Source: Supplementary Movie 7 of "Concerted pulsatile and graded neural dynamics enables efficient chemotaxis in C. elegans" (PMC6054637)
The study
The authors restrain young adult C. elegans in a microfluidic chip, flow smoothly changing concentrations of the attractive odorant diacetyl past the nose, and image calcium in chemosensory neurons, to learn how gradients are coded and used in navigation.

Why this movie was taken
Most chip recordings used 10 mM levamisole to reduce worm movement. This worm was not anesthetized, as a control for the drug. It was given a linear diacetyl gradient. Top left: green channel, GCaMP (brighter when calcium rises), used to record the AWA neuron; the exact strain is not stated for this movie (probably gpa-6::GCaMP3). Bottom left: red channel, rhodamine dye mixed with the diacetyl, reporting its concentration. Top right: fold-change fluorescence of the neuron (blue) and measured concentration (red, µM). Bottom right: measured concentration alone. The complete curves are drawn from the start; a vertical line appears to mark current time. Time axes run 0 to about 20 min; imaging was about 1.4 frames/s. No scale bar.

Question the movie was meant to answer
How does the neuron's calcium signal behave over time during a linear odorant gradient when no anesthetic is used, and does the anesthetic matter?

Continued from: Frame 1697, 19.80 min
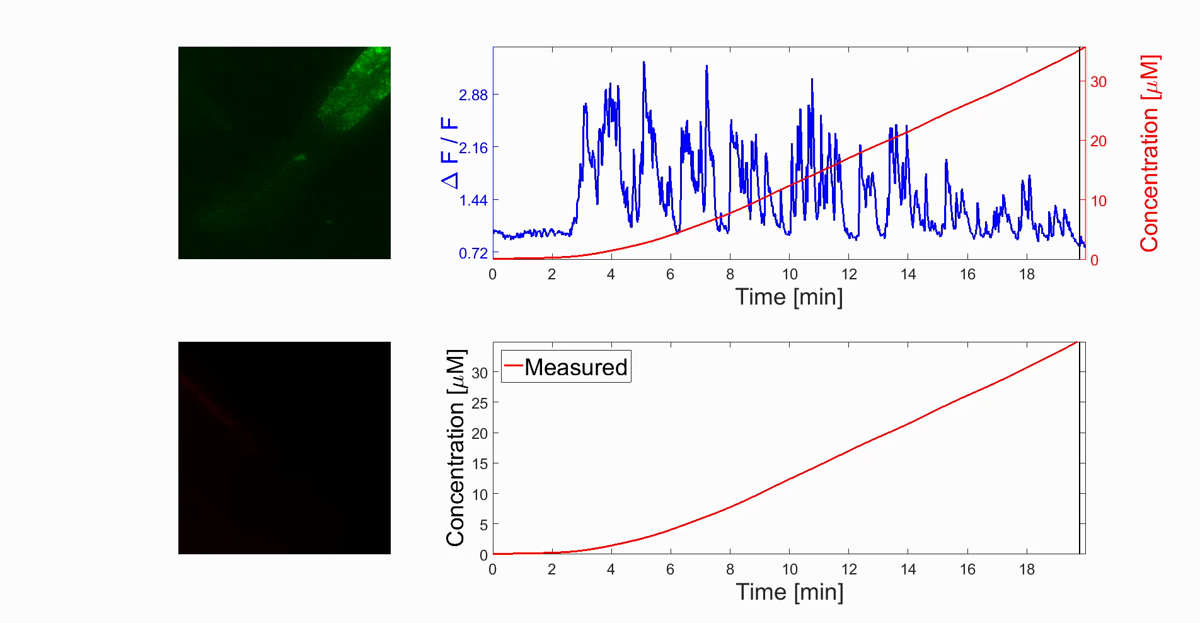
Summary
AWA turned a smooth rise in diacetyl into repeated, weakening calcium pulses. From other work, diacetyl binds ODR-10 on AWA's cilium, and G-protein signalling through TRPV channels depolarizes the cell and recruits voltage-gated calcium channels. AWA rested near baseline (fold-change about 1) until about 2.6 minutes, then pulsed while diacetyl was still below about 1 µM. Its tallest peaks, near 3.3, came at 5.1 and 7.2 minutes, with the dendrite often brightening alongside the cell body. Between bursts it repeatedly returned near baseline, including around 6.2, 10 and 11.9–12.3 minutes, while odor kept climbing. Slow negative feedback that builds up and then wears off could explain these pauses, but most of them also came with the head curled to one particular side. Pulses reached only about 2.4 at 13.4–14.0 minutes and mostly 1.3–1.8 after 15.5, with an uneven recovery near 18. AWA ended dim and quiet at about 35 µM. Adaptation probably contributed to the decline; in other work, adaptation to repeated diacetyl involves removing ODR-10 from the cilium [PMC11593760]. Diacetyl's fractional rise was also shrinking.

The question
The movie answers this partly. It shows clearly that without levamisole, AWA pulses repeatedly during a smooth, near-linear rise, so the drug is not required. The trace shows this best: flat at 0.00 minutes, pulsing from about 2.6, and weak by 16.90. The bright cell body and dendrite at 8.59, against the dim cell at 19.80, support it. Movement cannot easily explain threefold swings: before odor, bending and retreating changed the cell's brightness by no more than about 20%, and the gut still in view stayed bright when AWA dimmed. In the paper's Movie 1, a nearly motionless and presumably drugged worm pulsed much the same way: a first rise near 3 minutes, about 30 pulses of roughly 1.5 to 3.8, returns to baseline, and small pulses at the end. Its gradient was about ten times steeper, so it is not a matched control. Whether levamisole alters pulse size, timing or adaptation remains unanswered: there is one worm each, and no constant-odor or odor-free recording.

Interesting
First, pulses shrink while diacetyl's slope stays near 2.3 µM per minute after about 10 minutes. AWA may sense fractional change, or adapt to accumulated odor. The decline is clear and the cause uncertain: equal peaks at 5.1 and 7.2 minutes, and the rebound near 18, do not fit a strict fractional rule. Nor does Movie 1, where pulses still reached 2.2–2.9 at 20–25 minutes with odor rising only 5–7% per minute. Exponential gradients at several starting concentrations would separate these, with odor-free recordings to control for bleaching.

Second, AWA bursts and pauses without measured odor steps, suggesting fast and slow negative feedback. I am fairly confident of the pattern, not of its origin. Pulsing in a nearly motionless worm suggests that head movement is not needed for it. Faster calcium or voltage imaging in *egl-19* and potassium-channel mutants would test intrinsic excitability; *unc-13* and *unc-31* mutants would test circuit feedback.

Third, AWA's activity depended on which way the head bent, not on how straight it was. Curls toward one side went with silence, as at 6.2, 7.7, 12.1, 13.1 and 15.0 minutes; strong bends toward the other went with pulses, as at 5.1, 7.2, 8.8, 15.3 and 17.9. The link held from early to late and survives allowing for time and position, though AWA fired through a silent-side curl after 10 minutes and stayed silent in both bends at the end. Before odor the two bends gave equal brightness, so optics alone is unlikely, although those frames are few. The dye, once visible, was no fainter where the nose lay during silent-side curls, which gives no support to odor access. Head motor or stretch feedback onto AWA, or AWA steering the head, are guesses; bend and calcium change within about two seconds of each other, too close to order. In other work, head bends and odor signals meet in the RIA interneuron [PMC6325537]. Posture tracking in several undrugged worms with a calcium-insensitive reference in AWA, plus imposed bending and *unc-13* mutants, could test it.

